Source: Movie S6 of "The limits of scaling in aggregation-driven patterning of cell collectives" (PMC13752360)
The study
The authors dissociate presomitic mesoderm tissue (tailbud and posterior presomitic mesoderm) from E9.5–E10.5 mouse embryos, place the primary cells on fibronectin-coated areas of defined size, and use imaging, chemical perturbation and modelling to ask how cell fate patterns depend on system size.

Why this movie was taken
It follows the cultures for longer than the earlier movies. Cells come from a reporter mouse line for T (Brachyury, a posterior marker); only the T reporter channel is shown, in blue, brighter where reporter activity is higher. Two separate cultures are side by side: the left is an extended version of Movie S1, the right is from another experimental day. No drug treatment is stated. The disks used for this type of imaging were about 450 µm across. One confocal z-slice (5 of 13) is shown, every 5 min; the clock gives minutes after dissociation, from 650 to 1255. Scale bar 100 µm. White arrows are annotations added by the authors.

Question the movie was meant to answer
What happens to the spatial distribution of T reporter signal on the disks at later times?

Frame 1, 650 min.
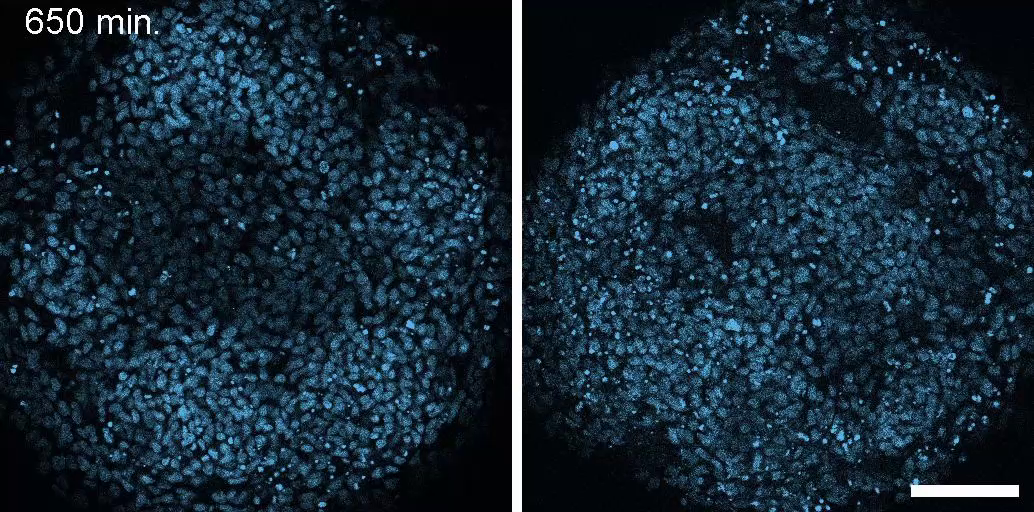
These disks rebuild a piece of the mouse body axis from loose cells. In the embryo, tailbud and posterior presomitic mesoderm cells express the T-box factor T (Brachyury), sustained by Wnt and FGF signalling, and they lose it as they are left behind and mature toward somite fate. Dissociation erases each cell's original position, so any pattern on the fibronectin disk must come from cell–cell signalling, sorting, movement and the edge. The longer recording asks whether that pattern holds, shifts or breaks up.

Nearly 11 hours after dissociation, cells on both disks have formed crowded sheets, and the T reporter sits in their nuclei at graded levels. The left culture is already regionalised: T-high cells form a broken peripheral band of several dense domains around a centre where nuclei are present but dim, so central cells have probably lowered T rather than simply left. The right culture is less resolved, with T-positive cells still spread through the interior. Its darkest pockets hold few visible nuclei, so they could be gaps or cells outside this optical slice rather than T-low tissue. The compact, very bright bodies smaller than nuclei are probably dying cells or fragments, and should not be read as high T.

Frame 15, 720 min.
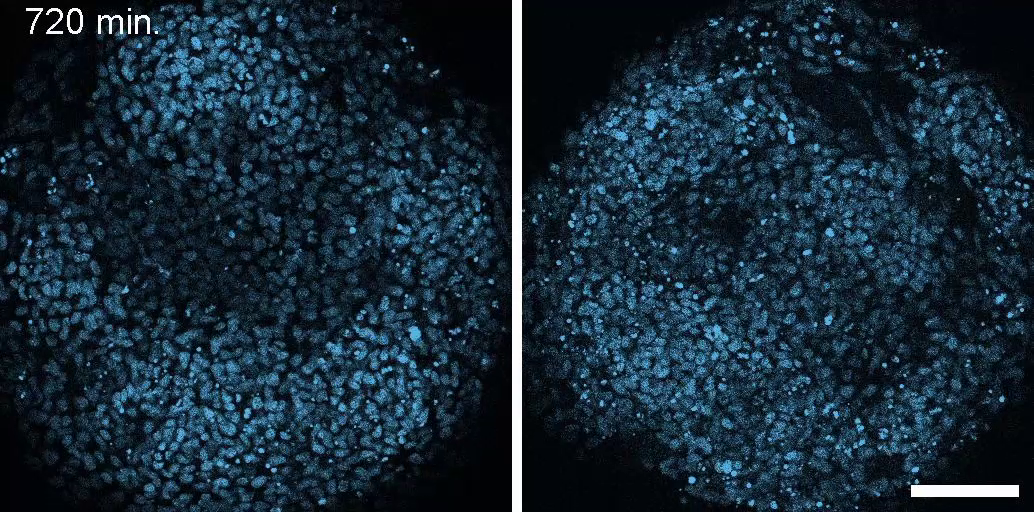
Both cultures are sharpening T differences between neighbouring regions, and the right one is starting to catch up. On the left disk, the peripheral T-high cells gather into more distinct domains: the one farthest from the scale bar is more compact, and the opposite domains meet the centre along a clearer border. Central nuclei are still there and still dim, which supports lowered T rather than an empty centre.

On the right, T-high cells now stand out in separate peripheral groups. A dimmer zone containing faint nuclei has spread around the inner dark pocket, while much of the remaining interior still carries T. Elongated nuclei border the dark cleft near the rim, suggesting cells stretched or aligned along a gap or a fold out of this slice.

The change is gradual. Local Wnt/FGF feedback could sustain T within groups while cells outside lose it, but adhesion-based sorting could also contribute; this single reporter and slice cannot separate them.

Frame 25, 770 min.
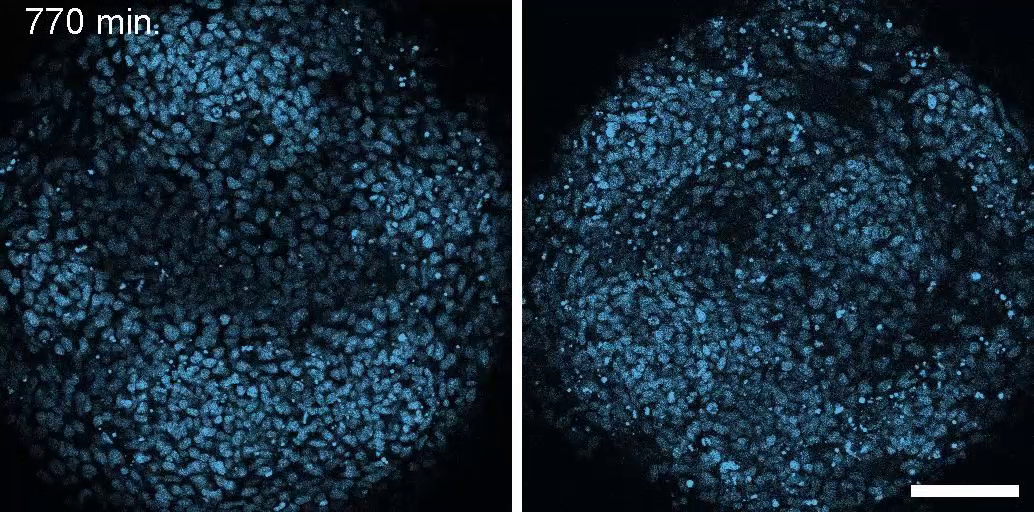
Both cultures are resolving T-high cells into discrete communities. On the left disk the contrast steepens because the domains brighten and pack more tightly: the domain farthest from the scale bar and the opposite crescent both gain T signal, while the centre hardly changes and stays filled with dim nuclei. This centre had already lost most of its T before 650 min in the earlier recording of the same culture, so the present step is mainly one of T-high cells raising T or crowding together. The crescent has a sharp inner border but still carries two denser cores. Neighbouring nuclei shift between frames, so cell mixing or sorting could also sharpen it.

The right disk adds to the earlier picture of peripheral groups: T-high cells also gather in a rounded cluster well inside the rim as tissue around it dims. The edge is therefore not strictly required for high T here, which agrees with the authors' large wells, where T-high domains form with no disk edge beside them; local mutual support among T-high cells is a plausible guess. The widest part of the cleft near the rim narrows and its elongated nuclei become less obvious, probably because cells moved into this plane, but the dark strip between the cluster and the rim group stays.

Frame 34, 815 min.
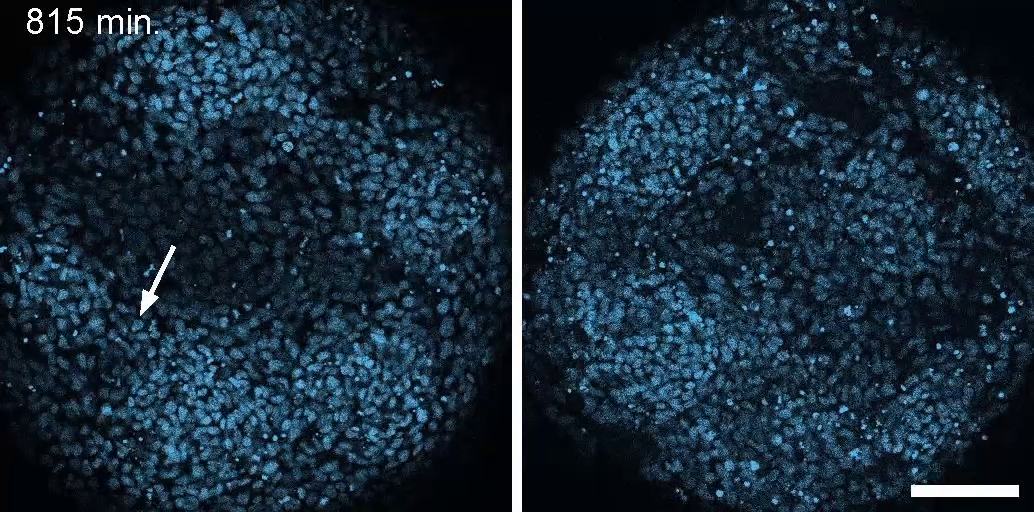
The left culture is strengthening its T-high communities and bringing two of them closer, while its centre dims only slightly. At the authors' arrow, moderately T-positive cells link a lateral domain with the large crescent. A link of this strength was already there at 770 min, so this is a weak contact that persists, not a new merger; T still drops to about three quarters of the lateral domain's level between them. A clearer change is on the side facing the other culture, where T rises in the gap between that lateral domain and the domain farthest from the scale bar. Cells could have moved in from the flanks or raised T in place; the single reporter cannot tell. Central nuclei remain visible.

The right culture is reorganising unevenly. The community across the disk from the rim cleft becomes denser and more distinct, and the group nearest the scale bar also brightens. The rounded inner cluster loses its clear outline and blurs into moderately positive tissue, though its T hardly falls, so its cells are probably mixing or shifting. The dark strip between it and the rim group widens and clears of nuclei, by about 40% in area, which suggests that the two tissues part locally or leave this plane.

Some small bright bodies are bars or pairs, probably mitotic chromosomes rather than debris, so proliferation may also be reshaping these domains.

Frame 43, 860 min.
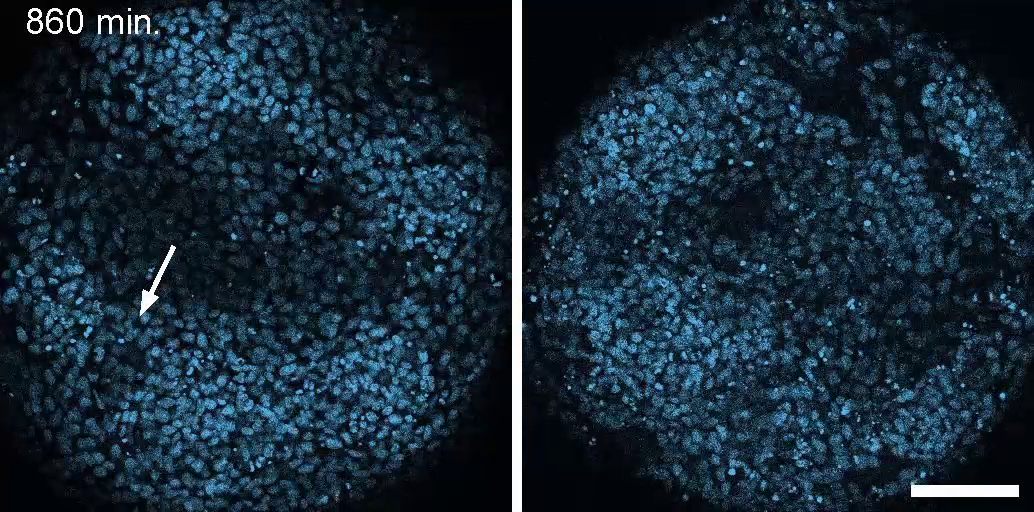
The left culture holds its separate T-high communities without a further merger. The weak link at the first arrow persists, so it was not a passing fluctuation, but it is no stronger, and the two domains on the side facing the other culture are still divided by a dimmer gap with scattered T-positive cells in it. Nuclei shift and rearrange along these borders, so cell movement probably contributes to what happens there. The centre keeps its dim nuclei. At the edge of the T-low tissue, beside the lateral domain facing the other culture, a small nucleus-poor pocket opens partway through the interval, perhaps a gap or tissue leaving this plane. Paired bars near it look like separating chromosomes, strengthening the case for proliferation at the edge of the T-low tissue.

The right culture is drawing its inner T-positive cells toward the rim. The dark strip between them and the rim group shifts rimward, becomes a cleaner slit that runs into the wider part of the cleft, and shrinks by about a fifth in area. The slit sets off the rim group sharply, yet the tissues on its two sides are getting closer. Meanwhile the group nearest the scale bar brightens, so T rises there rather than merely outlasting the loss around it.

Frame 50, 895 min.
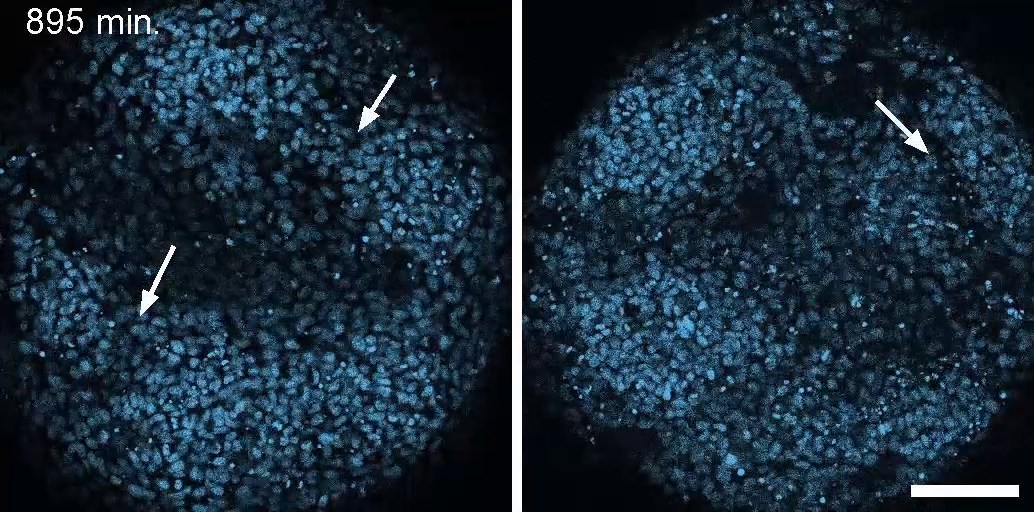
The right culture is now closing the cleft between two T-positive communities, while the left ones stay in contact without fusing. On the right, the slit collapses to a thin seam at the arrow: the nucleus-free area drops by about four fifths in 35 minutes. Inner T-positive cells have been moving toward the rim, and they now face the rim group directly, so tissue displacement brings the communities together. Across the disk, two other domains grow denser and remain separated by dimmer tissue, and the group nearest the scale bar keeps gaining T, so approach and sharpening proceed together. Cohesion between like cells, perhaps helped by tissue contraction, could do both; T induction may add to it.

On the left disk, the authors' new arrow marks where the domain farthest from the scale bar meets the lateral domain facing the other culture. Loosely spaced T-positive cells run through that junction, at clearly lower T than the domains themselves, and the older link is equally weak. The first domain also sends a tongue of moderately T-positive cells into the dim centre, so its inner border is not fixed. The nucleus-poor pocket fills, suggesting a transient gap.

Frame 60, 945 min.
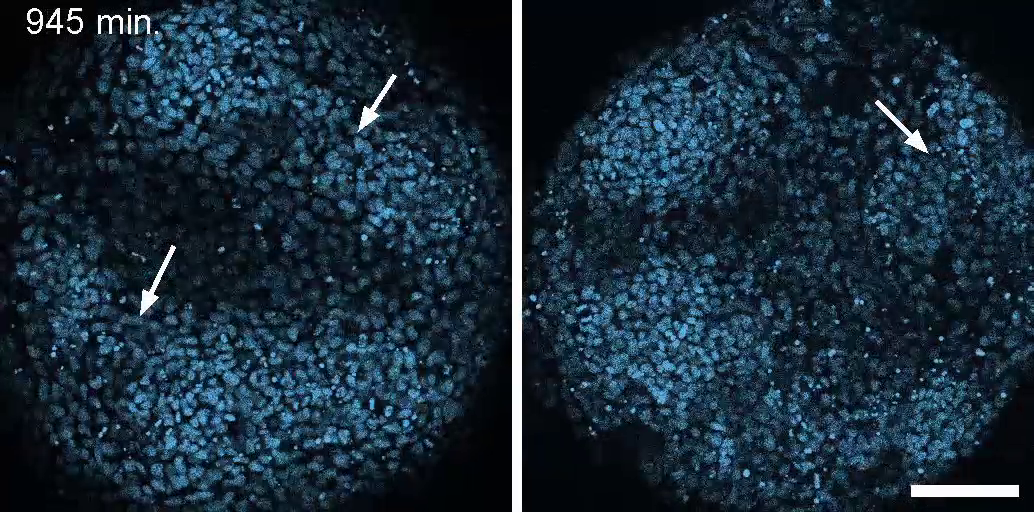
The right culture begins to fuse two T-high communities once the tissue between them has closed. The cleft strip is gone by about 920 min, nuclei occupy the seam at the arrow, and T across it rises from about 60% to nearly 90% of the level in the weaker group, while a compact inner group can still be told from the rim group. Tissue closure therefore came first. Across the disk, a corridor of dim nuclei still separates the two large domains, and the group nearest the scale bar stands out because its own T keeps rising while nearby tissue hardly changes. Contact seems to favour fusion, but whether through cohesion or T-sustaining signals remains open.

On the left disk, an arc of T-positive cells links two domains at the newer arrow, along the inner side of the dim gap, though at about two thirds of the domain level. The lateral domain shifts roughly 10 µm toward that join, so movement contributes. The tongue does not simply fade: its cells draw up against the domain they came from and become a moderately T-positive inner margin. The older link persists but stays dimmer than the domains it joins.

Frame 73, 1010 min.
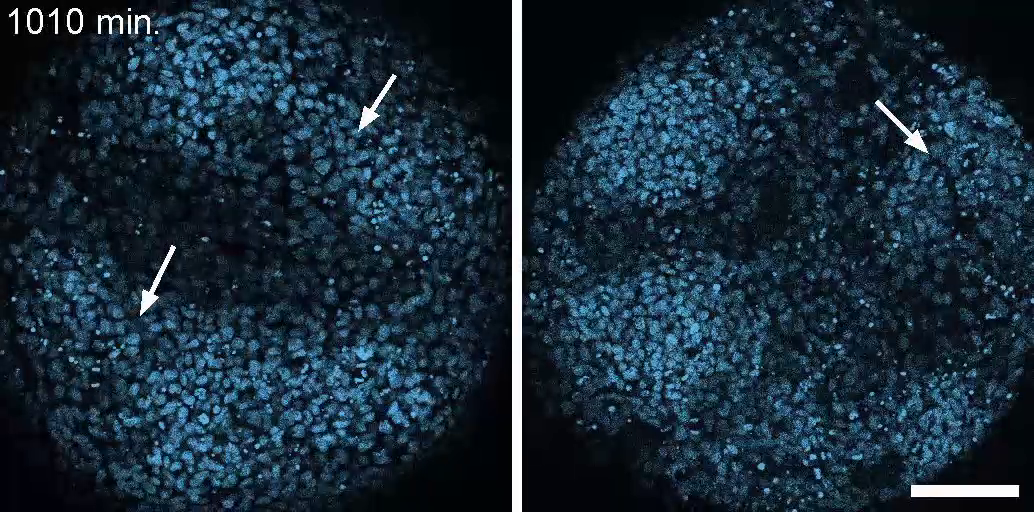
The T-high communities on the right disk are completing their fusion at the arrow. The compact inner group loses its outline as T-positive cells spread across the former seam, and the rim group becomes denser. Inner-facing cells dim, so the joined domain ends up weighted toward the periphery. The inner tissue is drifting toward the rim, so movement explains part of this shift; T loss among the cells left behind probably explains the rest.

Across that disk, the two large domains become more uniformly T-high with cleaner borders, yet they stay apart across a corridor of dim nuclei. Being neighbours is evidently not enough for merging, at least over this hour; actual contact may be needed.

On the left disk both joins strengthen. The older link fills out as the lateral domain moves about 10 µm toward the crescent, and T also rises along the newer join. Paired bright bars nearby probably mark a cell in anaphase. The lateral domain facing the other culture loosens as it moves toward the newer arrow, while the centre stays T-low, with only some of its dim nuclei still easy to make out. The domains therefore grow together at the same time as their cells rearrange.

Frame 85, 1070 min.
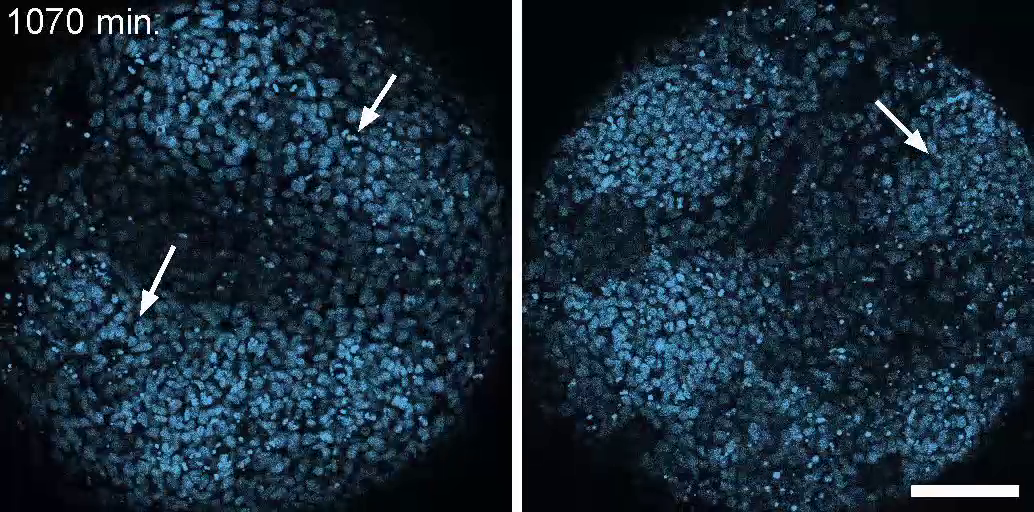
The fused T-high community on the right disk now behaves as one unit. Around the arrow the seam can no longer be picked out, and T-positive nuclei pack into a single rounded domain against the rim, completing the merger. The group nearest the scale bar also rounds up. The two large domains across the disk come slightly closer at mid-corridor, where some moderately T-positive cells lie between them, but they do not join. The corridor darkens only at its rim end, where nuclei become hard to see; cells there may have lowered T further or left this plane. Smooth, compact outlines are what cohesion among like cells would give, but T loss at domain edges could look similar.

On the left disk, the join at the newer arrow broadens into a thick band, so those two domains now read as one. Tissue from the lateral domain has drifted into this band and the domain's own outer part is dimmer, so the merger partly relocates T-high cells. A small pocket with bright fragments, probably dying cells, opens at its inner edge and refills within about 20 to 30 minutes. The older link is now stronger too, while dim tissue still interrupts the ring on its two flanks.

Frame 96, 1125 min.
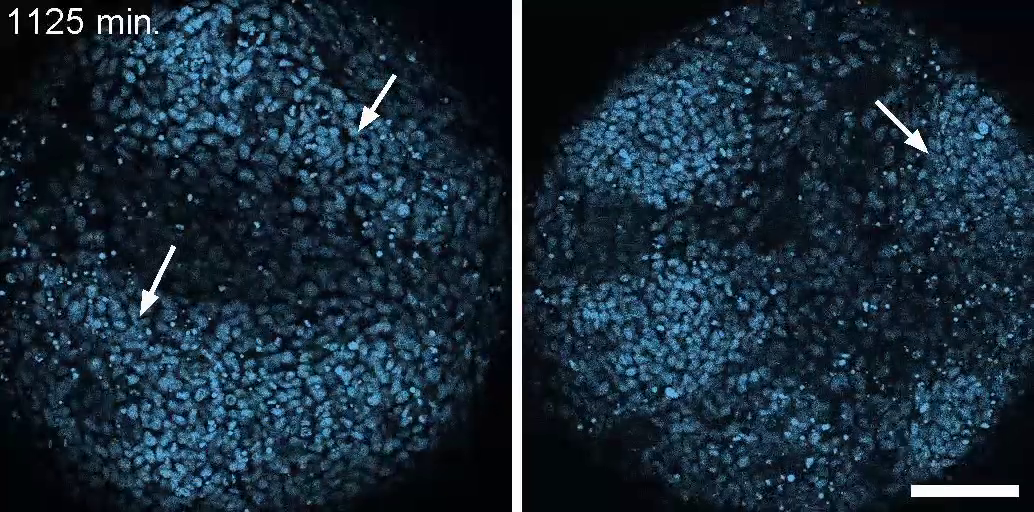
Both cultures are now mainly maintaining their pattern, with the last joins becoming complete. On the left disk, the older link is now hard to tell from the tissue it joins, and T along the newer band reaches about nine tenths of the weaker domain's level. T-positive nuclei pack more tightly on the band's inner side, even as individual nuclei keep rearranging. T-high territory on this disk is now about as large as it has been in this recording. The crescent's inner border stays sharp and the centre stays dim, without further measurable loss. Clusters of small bright fragments appear in the centre midway and then thin out; some T-low cells are probably dying there.

On the right disk, the fused community keeps its bright core along the rim and gains T there while its inward side dims, continuing the peripheral bias. The two large domains still have not bridged their corridor. Such stability would fit local T-sustaining feedback plus cohesion, with fusion limited to communities that touch, but this reporter cannot test either.

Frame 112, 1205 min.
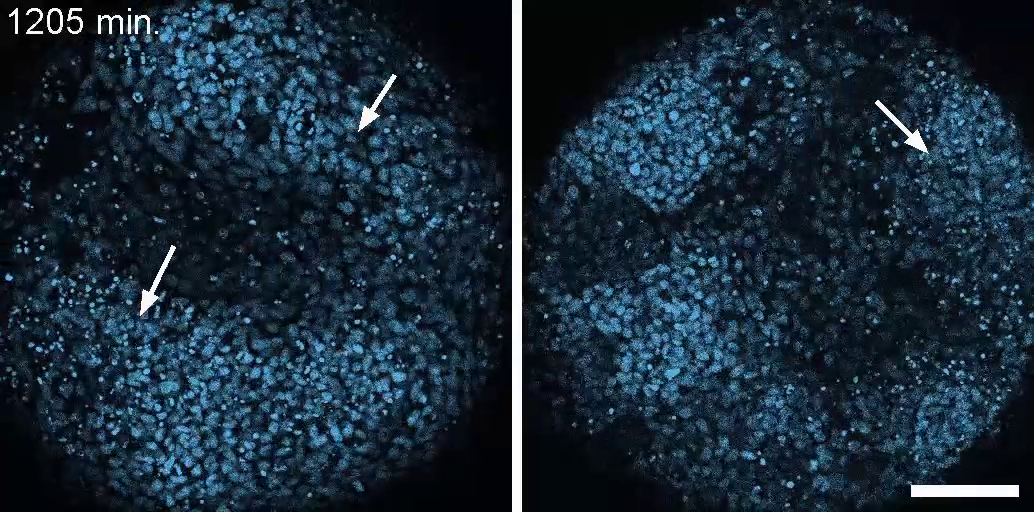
The two large T-high communities on the right disk face each other more closely but become more sharply separated. The one farther from the scale bar packs into a tighter, wedge-like domain with its tip toward its neighbour, yet their T-high edges remain about 35–50 µm apart, several cell widths. The corridor loses T, especially at its rim end, and a dark, nucleus-poor pocket clears at the wedge tip. Cohesion probably rounds and sharpens the domain, so this looks like a boundary forming rather than a fusion. The community at the arrow persists against the rim without losing T, with more bright fragments along its inner side.

On the left disk the joins hold and the centre stays T-low, but the lateral domain facing the other culture has become much dimmer than the band it fed. Nuclei near the newer arrow encircle small dark spaces, possibly a rosette or a site of cell loss. Bright fragments multiply along the flank beside the older join, roughly doubling there, and a nucleus-poor pocket darkens near that rim. Cell death is probably rising locally late in culture, so dimming there need not mean T regulation alone.

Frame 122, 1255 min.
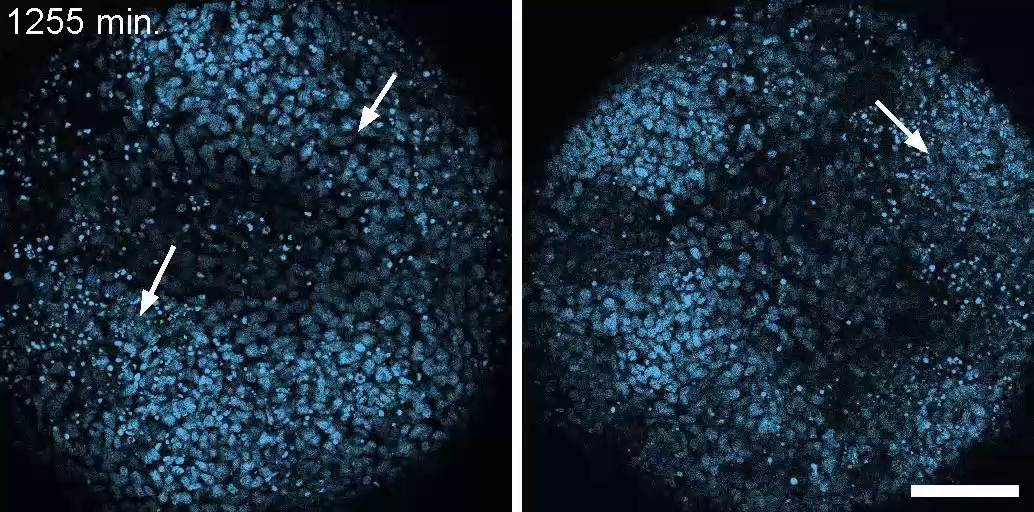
The cultures end by holding their T-high cores while the margins and some joins weaken. On the right disk, the two large domains draw slightly apart: the wedge-like tip rounds back, its neighbour's inner end loosens into scattered, moderately T-positive nuclei, and the dark tissue between them widens, so facing each other across a gap does not guarantee fusion. The community at the arrow remains against the rim, with more bright fragments along its inner flank.

On the left disk, nuclei close the small dark spaces near the newer arrow within about 25 minutes, which fits a transient gap better than a stable rosette. T falls in that band and in the lateral domain facing the other culture, so T-high territory on this disk shrinks by about an eighth, mostly on that side, while the crescent and the domain farthest from the scale bar keep their T-high cores. Fragments gather in the T-low centre and especially beside the older join, where intact nuclei are harder to pick out. Death is probably eroding that join, so late T patterns likely reflect survival as well as T-sustaining signals and cohesion.

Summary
Dissociated tailbud and posterior presomitic mesoderm cells rebuild spatial differences in T, which Wnt and FGF sustain in the embryo. At 650 min the left culture already has T-high domains around a dim centre, and the earlier recording of this culture shows that centre losing T mostly before then; the right culture is more mixed. From 650 to about 900 min T-high cells gather and brighten into communities. The left centre changes little, whereas the right interior dims by about 30% over the whole movie. Neighbouring communities then join. On the left, weak links present by 815 min strengthen mainly between 945 and 1125 min, as the lateral domains shift toward the joins. On the right, a cleft closes between 860 and 920 min, and an inner group merges with the rim group by about 1040–1070 min. Two larger domains there never fuse. By 1255 min the T-low regions remain, bright fragments have increased, probably from dying cells, and T-high territory on the left has shrunk again, mostly beside the newer join.

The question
At later times, T signal stays regionalised on both disks but its domains remain mobile: some neighbouring T-high domains merge into fewer, larger ones. The movie answers this clearly as description. Compare 895 with 1125 min for the left joins, and 860, 945 and 1070 min for the right merger. Merging is not universal: the two large right-hand domains stay several cell widths apart and the corridor between them gets darker, and the left ring is never closed. Mechanism is answered only partly. Tissue moves toward the joins, by about 30–40 µm for one left lateral domain between 815 and 1070 min and up to 25 µm for the right inner group between 770 and 920 min, so movement contributes. Two cultures, one slice and one reporter cannot measure how much T also changes in place, nor show whether the pattern has reached a final state.

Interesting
First, the right-hand merger follows tissue closure, whereas neighbours across a T-low corridor stay apart. Contact may permit fusion; confidence is moderate to low, from few events. In other cultures of re-aggregated presomitic cells, cells sort by axial origin, but this is not required for pattern to start [PMC4752819]. Mosaic nuclear labelling with tracking through all slices would separate mixing from T induction, and cutting or blocking contact would test the requirement.

Second, the merged right-hand community loses T on its inward side, keeps it at the rim, and ends dimmer than the large domains. Part of this is drift of cells toward the rim; the edge may also favour T, or inner cells may be dying or leaving the slice. The edge is not needed for T-high domains to form, since they appear as scattered spots in the authors' large wells. Confidence is low; Wnt and FGF activity reporters, a constitutive nuclear marker and altered disk shapes would help.

Third, small bright bodies roughly double on the left disk from 1010 to 1255 min, most clearly in the centre and beside the older join, and rise by about a third on the right, along the fused community's inner flank. Survival may therefore shape late T patterns. I am fairly sure these bodies increase, less sure they mark death; a live caspase reporter and caspase inhibition would test both points.

